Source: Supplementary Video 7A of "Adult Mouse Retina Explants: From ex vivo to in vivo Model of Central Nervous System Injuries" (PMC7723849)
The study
The authors culture pieces of adult mouse retina on poly-L-lysine and laminin so that axons of retinal ganglion cells grow out over the glass. They use these cultures to study axon growth, growth cones, organelle transport and laser injury of single axons.

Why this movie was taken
It is the uninjured recording in the organelle transport part; axons were filmed for 5 min before and 5 min after a laser cut. It shows one axon before any cut, after about 2 weeks in culture. The explants came from PTEN-floxed mice whose eyes were injected with AAV2-Cre to delete PTEN in retinal ganglion cells (a Thy1-YFP reporter may also be present; not stated for this clip). Red is LysoTracker Red, a live dye that labels acidic organelles and is used here to track lysosomes. Single panel, confocal, one image per second; printed clock 00:00 to 05:00 (min:s). Printed arrows mark the directions of the soma (left) and growth cone (right). Scale bar 10 µm.

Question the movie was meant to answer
Do LysoTracker-labelled organelles move in an intact adult axon, and if so, in which direction and how fast?

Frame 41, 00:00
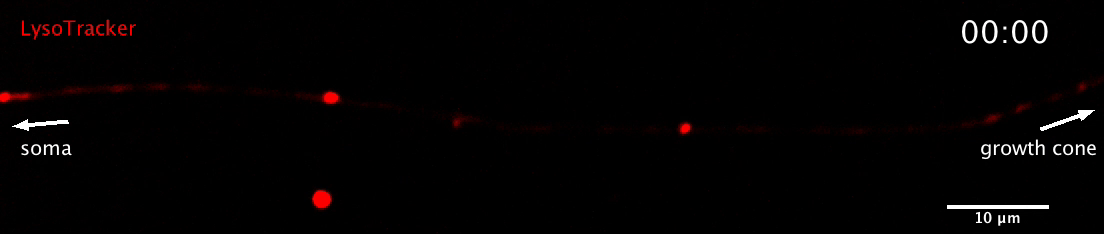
A retinal ganglion cell axon has regrown from an adult retinal explant, and a stretch of about 110 µm of its shaft is in view between soma and growth cone. LysoTracker accumulates wherever a V-ATPase has acidified a lumen, so it marks lysosomes but also late endosomes and autophagosomes that have fused with them. In other neurons, axonal microtubules point their plus ends toward the growth cone; dynein carries maturing degradative organelles back to the soma, while kinesins carry some lysosome-related organelles outward, with frequent pauses. PTEN deletion, which raises PI3K–mTOR signalling and growth capacity, may also influence lysosome supply, but this clip has no comparison. The movie asks which way these organelles travel and how fast before injury.

The axon appears continuous and thinly stocked: three strongly labelled organelles or clusters lie roughly 30–35 µm apart, one at the soma-side edge, with a weaker one between the other two. Faint, elongated spots toward the growth cone are probably smaller or less acidic compartments, or organelles smeared by movement during the scan; dim label between them traces the shaft. The large round body beside the axon lies outside it, probably debris or part of another cell. One frame cannot separate moving from docked organelles.

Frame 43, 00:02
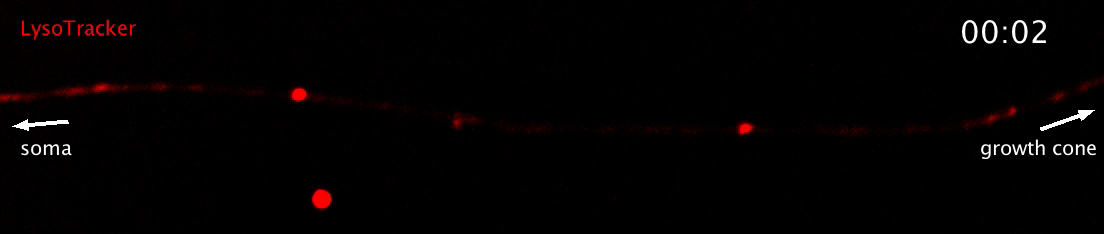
The axon is carrying acidic organelles both ways at once, as expected if kinesin and dynein are both active on the same microtubule array. The strongly labelled organelle nearer the soma moved about 3 µm somaward in 2 s (roughly 1.6 µm/s), a typical dynein speed in other axons. The one nearer the growth cone ran outward about 6 µm, near 3 µm/s. That is fast: outward LAMP1 vesicles average 1.5–1.7 µm/s in cultured hippocampal axons (PMC7478246). A kinesin probably drives it, with kinesin-1 the better-supported lysosome motor in axons and kinesin-3 not excluded; two steps are too few for a reliable mean.

The weak organelle between them stayed put, so it is paused or docked. The round body also held still, which rules out field drift. A dimmer organelle near the soma-side edge also ran outward, at about 3.8 µm/s over both seconds, and its first step fits an origin in the cluster first seen at that edge. Faint spots toward the growth cone shifted little or ambiguously. LysoTracker brightness alone does not predict direction here.

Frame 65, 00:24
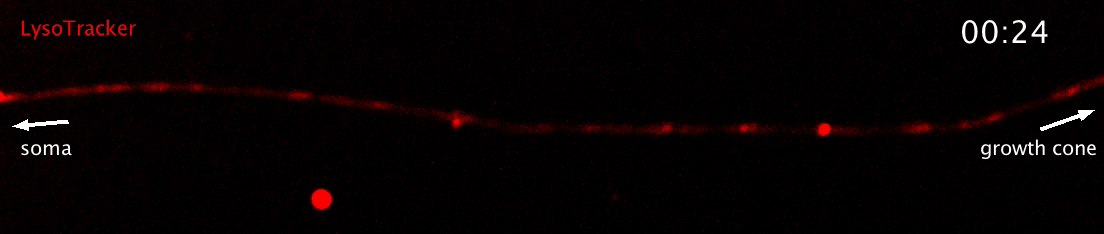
The axon passes traffic both ways through the same stretch, and its outward cargo shows two behaviours: one organelle stalls while another runs on. The strongly labelled somaward organelle covered about 29 µm in 21 s, averaging 1.4 µm/s, but not in one steady run. It slipped about 1.4 µm outward at 00:03, resumed, and stood almost still from 00:12 to 00:14 before reaching the soma-side edge. This fits a mainly dynein-driven organelle whose motors let go at times or meet opposing kinesins.

The bright outward organelle advanced roughly 7–8 µm by 00:06, then held almost still for 18 s, so its motors probably disengaged or it was tethered. The dimmer outward organelle kept near 3.6 µm/s, if this is one spot throughout. It crossed the somaward organelle at about 00:06, passed the docked organelle at 00:11, met the stalled cargo at 00:21 and was about 9 µm beyond it by 00:24. Neither held organelle nor oncoming cargo therefore blocks the shaft. Fainter cargo also moves in from the growth-cone side, including an organelle that creeps somaward at about 0.8 µm/s from 00:18, ending some 15 µm on the soma side of the stalled cargo.

The brighter shaft at 00:24 accompanies a brighter background, so it does not show increased acidification.

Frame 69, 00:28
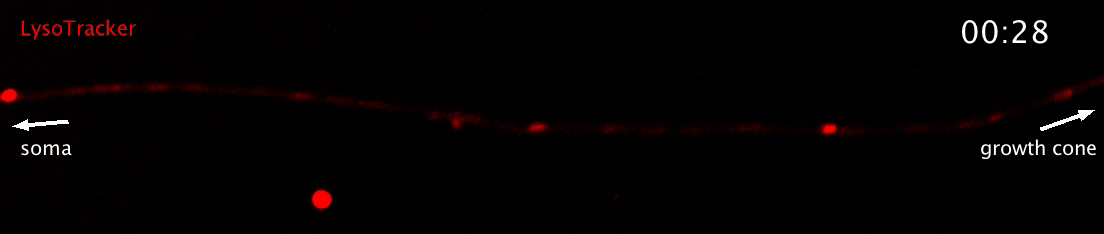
The axon now sends an acidic organelle somaward in a fast run, so speed alone does not separate kinesin from dynein cargo here. The organelle that had been creeping somaward ahead of the stalled cargo covers about 13 µm in 4 s, averaging 3.2 µm/s. Its steps lengthen from roughly 2.3 to 4 µm/s. This is probably dynein-driven, about four times faster than its creep and twice as fast as the earlier long run. It lies within the range seen for retrograde endosomes in other neurons, which average about 1.9 µm/s and reach 5 µm/s (PMC4674899). The speeding up could reflect lower drag or more motors engaging, though five positions cannot show which.

The dim outward runner meanwhile keeps going toward the growth cone, reaching about 20 µm beyond the stalled cargo by 00:27, so fast runs in opposite directions overlap in time. The strongly labelled outward cargo stays stalled, jiggling by about 1 µm, as if held on a loose tether. The weak organelle remains docked. At the soma-side edge, a bright organelle sits fully in view after shifting about 1 µm outward; it may be the long-run organelle pausing or reversing, or a different one.

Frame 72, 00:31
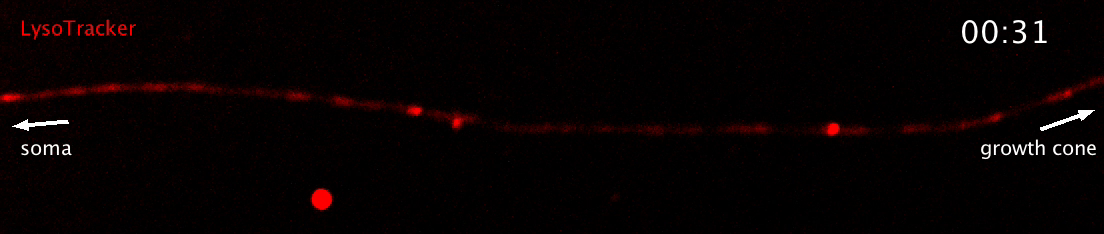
The fast somaward organelle has passed the docked one, so the axon can carry cargo past this site in both directions, given the earlier outward passage. The runner covers about 12 µm in 3 s (4 µm/s), if the dim spot at 00:29 is the same organelle. It takes two steps near 5 µm, then one of about 2.5 µm just beyond the docked organelle. Such steps are at the top of the range reported for dynein-driven endosomes in other axons (PMC4674899); the slowing could be partial motor detachment or drag, but one step cannot show a cause.

The docked organelle sits about 0.5 µm to one side of the shaft's midline, probably in a small swelling or side stub, which would leave the microtubule tracks clear.

The stalled outward cargo shifts about 1 µm somaward and back, still without net progress. At the soma-side edge, the bright organelle wavers outward by roughly half a micrometre, then returns and mostly leaves view, so any reversal was brief.

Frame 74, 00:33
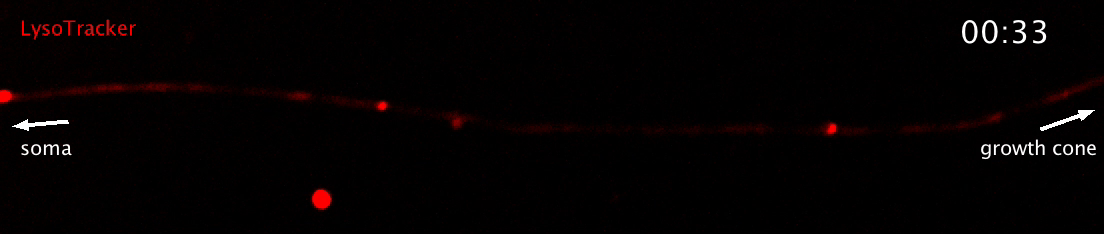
The axon's fast somaward organelle is losing speed: it covers about 2.5 µm in the first second and only about 0.7 µm in the next, without reversing. It slows only after it is well clear of the docked organelle, ending about 7–8 µm beyond it, so collision there is an unlikely cause. Probably some dyneins have let go, or opposing kinesins or a local microtubule feature now hold it back. Whether this becomes a pause is not yet clear. The earlier 4 µm/s was therefore a short burst.

The stalled outward cargo again moves nearly 1 µm somaward and returns within 2 s. This repeated recoil supports an elastic tether or balanced opposing motors over simple loss of motors.

At the soma-side edge, a strongly labelled organelle reappears, either the wavering one returning or a new arrival. The docked organelle dims along with the shaft, so its lower signal does not show a loss of acidity.

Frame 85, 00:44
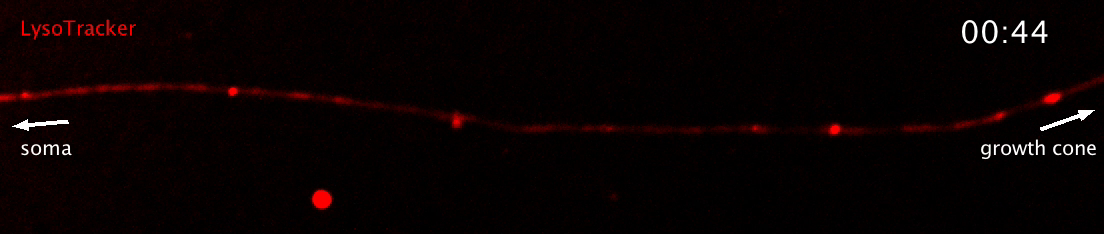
The axon's somaward organelle moves in bursts, so the slowdown at 00:33 was a lull rather than the end of the run. It averages about 1.4 µm/s to 00:35, then roughly 3 µm/s to 00:38. It then jumps about 2.3 µm outward within one second, drifts back somaward at about 0.5 µm/s to 00:43, and takes a 2.6 µm step by 00:44. Its net progress is near 15 µm in 11 s. The restart shows it kept, or quickly recruited, active motors, probably dynein. The outward jump could be a kinesin pull or elastic recoil; in other axons, endosomes held on a tether stall and jump back by less than 2 µm when dynein lets go (PMC4674899).

A strongly labelled organelle enters from the growth-cone side at 00:42 and advances about 5 µm somaward by 00:44, so the distal axon is sending more acidic cargo toward the soma. The stalled outward organelle and docked organelle make no net progress.

At the soma-side edge, bright cargo ventures about 2 µm outward by 00:35, then returns to the edge by 00:37. A dim organelle nearby also runs somaward, about 11 µm between 00:40 and 00:44.

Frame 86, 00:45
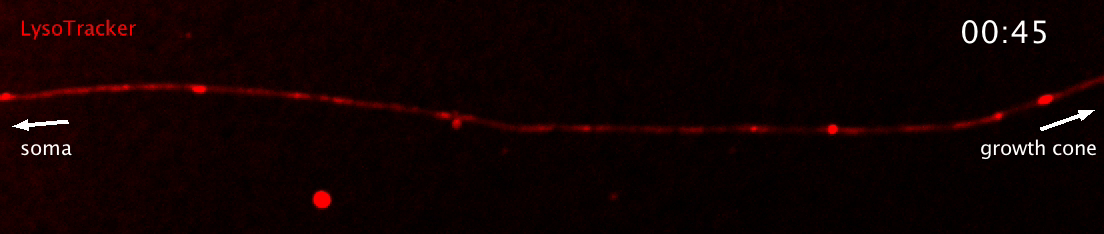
The axon's bursting somaward organelle has re-entered a fast phase, covering about 3.3 µm in this second, faster than the 2.6 µm step with which it restarted. It appears stretched along the shaft, from about 0.9 to 1.4 µm, most simply because it moved during the scan, though a pulled, tubular organelle is possible. A return to its earlier burst speed suggests that whatever caused the lull was temporary. Dynein probably re-engaged more fully or an opposing load let go, but one step cannot tell these apart.

The newcomer from the growth-cone side slows to about 0.8 µm/s after averaging near 2.5 µm/s, so neighbouring somaward cargoes change speed independently, which argues for control at each organelle rather than an axon-wide change in motor activity.

Beside the docked organelle, a separate small spot now shows in the shaft, just somaward. It may be cargo passing by, and it supports docking off the main track. The dim organelle near the soma moves about 2 µm further and reaches the soma-side edge. The stalled outward cargo stays put.

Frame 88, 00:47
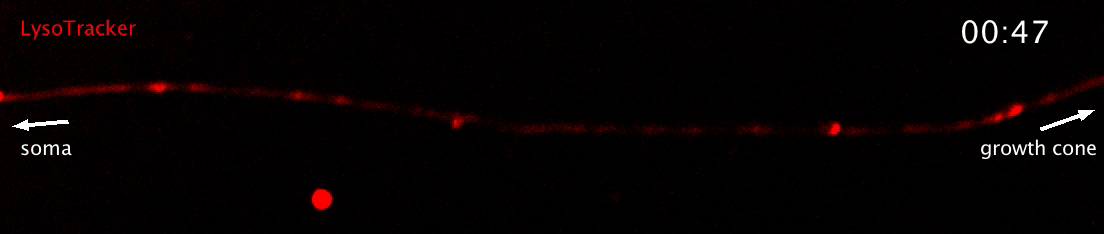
The axon keeps two acidic organelles running somaward, and their speeds now change in opposite directions. The leading bursting organelle slows from about 3.3 µm/s to 2.1 and then 1.9 µm/s without stopping. The newcomer from the growth-cone side picks up from about 0.8 to 1.0 and then 2.0 µm/s, so its slowdown at 00:45 was only brief. This strengthens the case for control at each organelle, probably through the number of engaged dyneins or local drag, over an axon-wide change in motor activity.

The newcomer is now within about 2 µm of a weak, stationary organelle, which will test whether it can pass.

The small spot beside the docked organelle moves about 1 µm somaward by 00:46 and then becomes too faint to follow confidently, so it was probably passing cargo. The dim organelle that reached the soma-side edge is no longer distinct. The whole image darkens over this interval, and that dimming does not indicate lost acidity. The stalled outward organelle makes no net progress.

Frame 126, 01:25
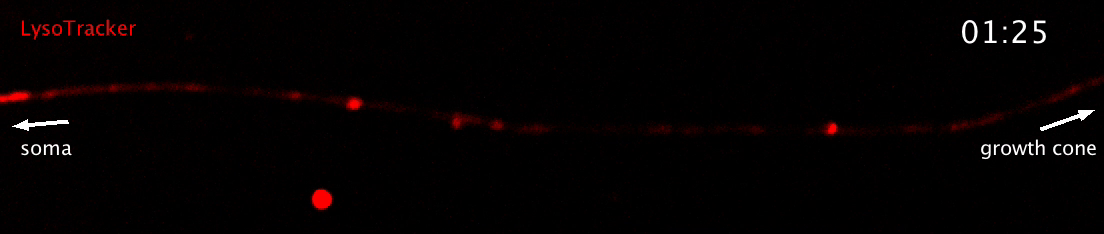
The axon moves a strongly labelled acidic organelle somaward past three stationary ones, so neither a stall nor a docking site closes the track. The newcomer covers about 66 µm in 38 s (1.7 µm/s). It first passes the weak stationary organelle near the growth-cone side at about 0.8–1 µm/s, slows just short of the stalled outward cargo at 00:59–01:00, and is through it by 01:02 in steps of about 2 µm. It then averages 2.1 µm/s, with a brief halt at 01:06–01:07, until it meets the docked organelle at 01:19, and clears that too. Such persistence fits well-engaged dynein and several usable microtubules.

The stalled site treats others differently. A smaller follower arrives from the growth-cone side by 01:01, stops 2–3 µm short of the stalled cargo, and from 01:03 to 01:09 moves about 3.5 µm back outward. Its net motor direction changed there, probably through a shift between dynein and kinesin; contact with the stalled cargo was not seen.

A dimmer organelle moves somaward at about 1.8 µm/s from 01:19 and is now about 4 µm short of the docked one. The bursting leader kept near 1.9 µm/s to 00:53, then left view. Bright cargo appears at the soma-side edge at 01:25. The stalled outward cargo has still made no net progress.

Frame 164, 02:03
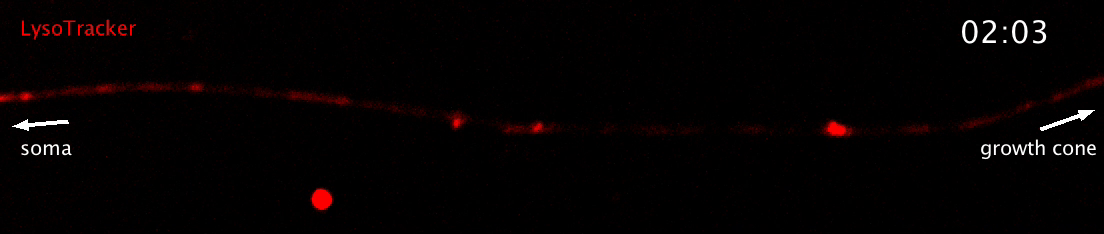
The axon halts a somaward organelle beside the long-stalled outward cargo, so this site can hold cargo as well as let it pass. A strongly labelled organelle enters from the growth-cone side at 01:28, runs somaward at about 3 µm/s and reaches the stalled cargo at 01:37. The site at once becomes brighter and about twice as long, and nothing comparably labelled leaves it, so this is a capture. The cluster stays through 02:03, and its two-lobed look fits two organelles held close together better than complete fusion. A shared tether, local microtubule ends or membrane contact could hold them; LysoTracker cannot tell which.

The axon also sends cargo outward: the organelle that appeared at the soma-side edge runs toward the growth cone at about 4 µm/s from 01:25 to 01:34, probably kinesin-driven, and crosses the somaward leader near 01:30 without stopping either. The leader runs at about 2.4 µm/s to 01:31, halts until 01:34, then runs again and leaves toward the soma by 01:43. A dim somaward organelle later halts at nearly the same place from 01:47 to 01:53 before continuing, which hints at a local pausing site.

The dimmer follower stops about 3–4 µm short of the docked organelle at 01:26, then moves about 5 µm back outward. The docked organelle does not move.

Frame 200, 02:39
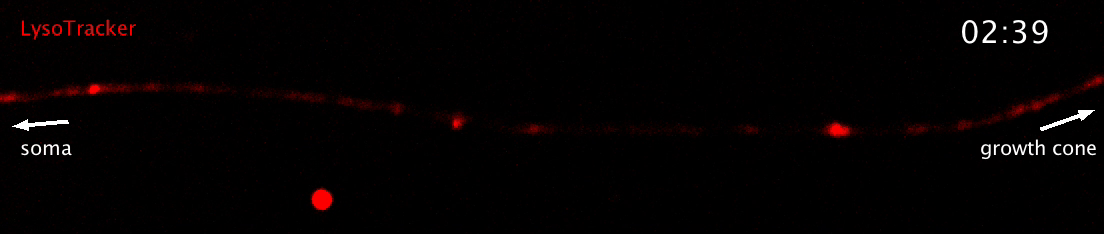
The axon sends two acidic organelles somaward in close succession, and both pause along the same stretch near the soma side. The leader is first distinct just somaward of the docked organelle, runs at about 2 µm/s with a 2 s halt, and from 02:20 creeps at about 0.1–0.2 µm/s beside a faint spot that had been still throughout. The follower passes the docked organelle at about 02:11, runs at about 2.3 µm/s, halts briefly twice, and draws within 1.5 µm of the leader at 02:25. One of the two then runs on ahead at about 2.3 µm/s while the other stays until 02:30; overtaking and simple succession cannot be told apart. They meet again further somaward at 02:32–02:33, and the single strong spot that results slows and stops by 02:36. No organelle leaves toward the soma then, so the two have probably joined or lie too close to separate. Halting at a shared place suggests a local influence, such as drag, microtubule layout or a resident organelle, on top of control at each organelle.

The stalled cluster shifts nearly 1 µm somaward by 02:21 and returns by 02:27 as one unit, so its elastic hold now seems to act on both members. A dim organelle rests about 7 µm on the growth-cone side of the docked one from 02:17.

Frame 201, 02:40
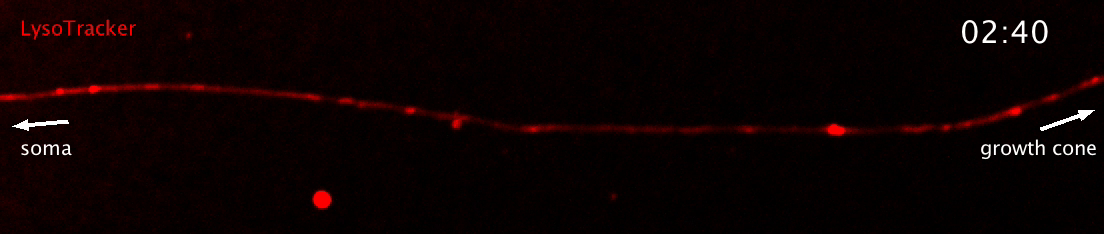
The somaward cargo near the soma has come to a standstill: the strongly labelled organelle that slowed there does not measurably advance this second. A second distinct organelle now lies about 3.4 µm on its soma side. It is most likely a dim organelle that was already there, because a faint spot has held within about 1 µm of that position for at least 20 s, and the shaft and background both brighten at 02:40. A member of the earlier pair separating in one fast step is much less likely, since the strong spot does not change place or split. The brightening is field-wide and does not show new acidification.

The stalled cluster, the docked organelle and the dim one resting on its growth-cone side all hold position, so these restraints persist. Toward the growth cone, small spots rearrange, probably including somaward movement of 1–2 µm, but their identities are uncertain. A spot just somaward of the docked organelle may have moved about 1 µm outward.

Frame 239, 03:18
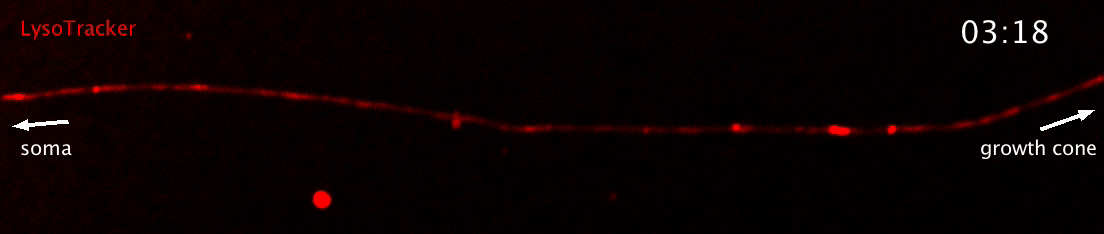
The axon brings two more acidic organelles somaward in stop-and-go runs, and one of them gets through the stalled cluster. The first, dimmer one moves from the growth-cone side at about 1.1 µm/s, then stops about 3 µm short of the cluster from 02:53 to 03:02. At 03:04–03:05 it is lost in the cluster, and at 03:06 an organelle of similar size emerges on the soma side, running at about 2 µm/s before it comes to rest about 10 µm beyond. Passage after a short hold is the simplest reading; exchange with a cluster member is possible.

The second, strongly labelled organelle enters at 02:43 at about 2 µm/s, so it starts fast, and then stalls from 02:48 to 03:03. It restarts in bursts, up to about 1.5 µm/s, and stops again about 5 µm short of the cluster by 03:16. Partial dynein detachment or a local hold would fit.

The organelle at a standstill near the soma at 02:40 was only paused: a strong spot leaves its site from 02:46 at about 2.6 µm/s, and a second follows from 02:49 at about 1 µm/s, which fits two organelles having lain together there. Another spot nearby drifts outward at about 0.5 µm/s. The docked organelle stays fixed.

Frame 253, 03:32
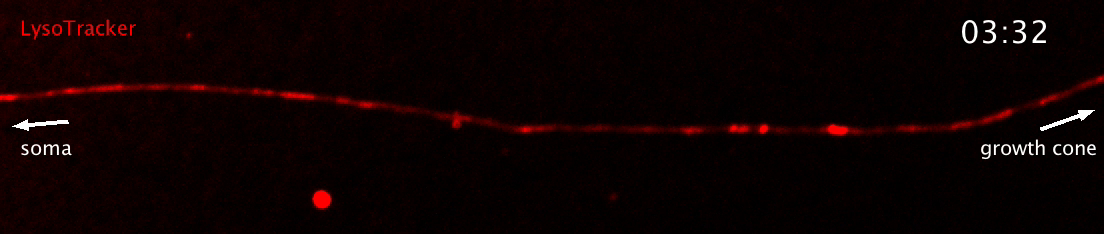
The axon lets the strongly labelled somaward organelle break into a burst and pass the stalled cluster, so this site can hold cargo but is not an obligatory trap. The organelle barely advances to 03:21, steps nearly 3 µm to 03:22, overlaps the cluster for a single frame at 03:23, and is about 3 µm beyond it at 03:24 and 5 µm beyond at 03:25. It covers about 11 µm in 4 s, near 2.7 µm/s, consistent with dynein engaging more fully. The crossing is too quick and even for exchange with a cluster member to be likely, and the cluster remains two-lobed afterwards.

During the encounter the cluster shortens and shifts about 0.5 µm somaward, then re-elongates and returns by 03:28. The passing organelle may have tugged it, but similar recoils occurred earlier without such an encounter.

The emerged organelle then nearly stops until 03:30 and creeps about 1.2 µm by 03:32, ending roughly 2–3 µm short of the resting organelle, which makes no net progress. The pause begins before contact, so direct collision is unlikely. The docked organelle stays fixed.

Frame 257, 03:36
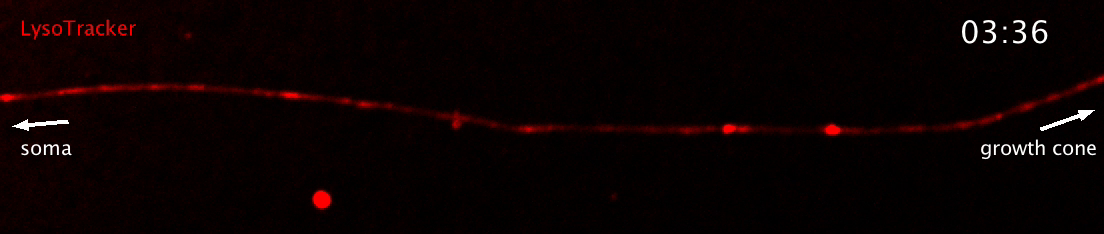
The axon's slow-starting organelle resumes moving somaward and closes on the resting one, which briefly checks it without becoming a lasting barrier. It covers about 1.4 µm to 03:33, then only about 0.5 µm as the two become a single compact body at 03:34. By 03:35 a bright organelle leads, with an elongated, weaker one 1.3 µm behind. Passing is the simplest reading: the weaker signal remains near the original resting site, and the bright organelle has then advanced about 3.4 µm in 4 s. A nudge to the resting organelle, or exchange of contents during contact, cannot be excluded, but their re-separation argues against lasting complete fusion. The leader then slips about 0.3 µm outward, so dynein has not yet restored a sustained run.

The stalled cluster shortens and shifts about 0.5 µm somaward by 03:36, with no distinct cargo passing it. This weakens the earlier idea that passing cargo tugged it; its own motors or tether suffice. The docked organelle stays fixed.

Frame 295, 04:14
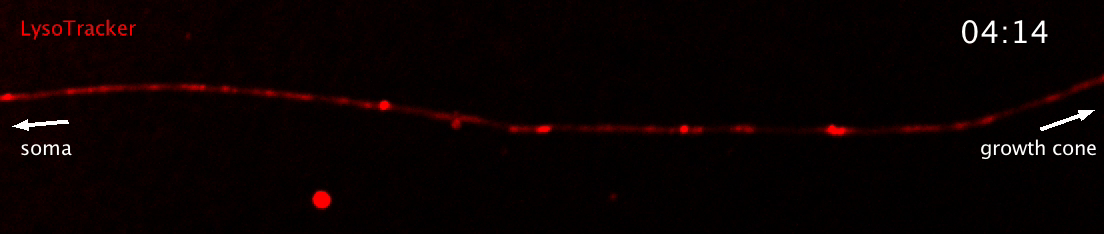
The axon carries the former leader about 34 µm somaward in 38 s, so its small slip at 03:36 was a brief hesitation. It averages about 0.9 µm/s, but as runs near 2 µm/s separated by halts: at 03:49–03:52, and again, fully still, from 03:57 to 04:04. It then passes the docked organelle at about 04:06 at 2.5–3 µm/s, slows and slips slightly outward by 04:14. The longer halt is about 4 µm short of the docked organelle, where the axon bends. A local change in microtubules might add drag there, but partial dynein detachment would also fit.

A smaller organelle enters the stalled cluster from the growth-cone side at 03:50 and one leaves on the soma side at 03:54 at a similar speed, so it most simply passes through. It joins the resting organelle's site by 03:58. From 04:02 that site empties as two spots leave one after the other, about 2 s apart, so the long pause has ended, although which is the newcomer is uncertain. One runs about 17 µm somaward at 1.6 µm/s and stops again; the other covers about 6 µm by 04:11, then slips 2 µm outward. The stalled cluster and docked organelle remain held.

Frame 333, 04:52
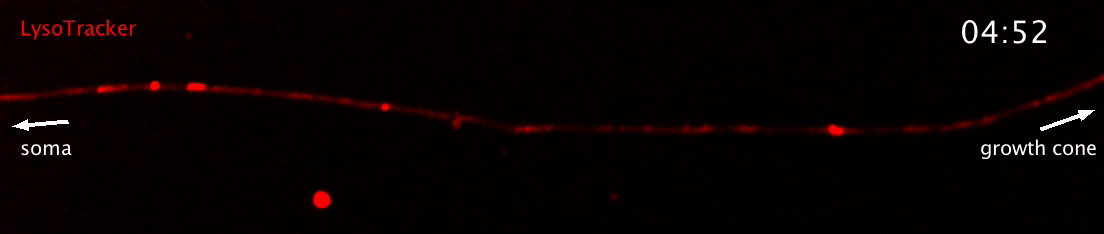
The axon keeps a procession of acidic organelles moving somaward, each on its own stop-and-go schedule. The leader stays within about 2 µm until 04:24, runs at about 1.1 µm/s to 04:31, almost stops until 04:38, then moves near 1 µm/s to a spot at rest since 04:20. A follower, held just before the bend until about 04:22, arrives there at over 2 µm/s, and by 04:46 the three form one larger body. By 04:48 a round organelle emerges, and by 04:52 it sits 4 µm ahead, leaving an elongated, brighter remnant. The leader has probably passed while the follower remains beside the resident; the reverse, or exchange, is possible.

A third organelle, slow until 04:33, then averages about 1.2 µm/s through the bend and past the docked organelle, and stops about 7 µm beyond it at 04:51. This weakens the idea that the bend adds drag and favours dynein engagement on each organelle.

The stalled cluster persists. A small spot lies 2–4 µm on its growth-cone side from 04:29 and merges with it by 04:37. One leaves on the soma side from 04:43, pauses about 5–6 µm beyond at 04:45–04:48, then runs on, so it probably passed through after a hold of about 6 s.

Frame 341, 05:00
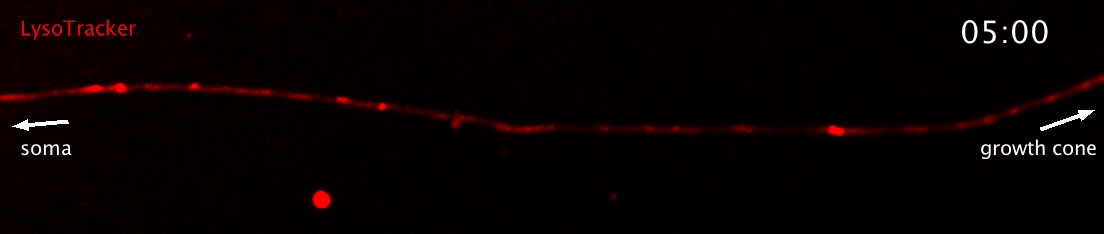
The axon ends the recording by separating its paused group beyond the bend into somaward and probably outward traffic. The elongated body splits by 04:55, leaving a small resident in place. The simplest match has the follower overtaking the round leader near 04:56 at 2–3 µm/s and joining the foremost elongated organelle by 04:58; exchange with the leader is possible. The leader creeps, then advances about 2 µm between 04:57 and 04:59.

From 04:57 a dim spot runs outward at 3–4.5 µm/s, probably kinesin-driven. Its track points back to the resident's site, so that pause may hold cargo bound either way.

Another organelle covers about 18 µm somaward by 04:59, averaging 2.5 µm/s, then blends into signal at the bend. The third organelle has stalled after passing the docked one, while the cluster stays held. This intact axon therefore moves acidic organelles both ways, more conspicuously somaward, in runs of roughly 1–4 µm/s broken by long pauses.

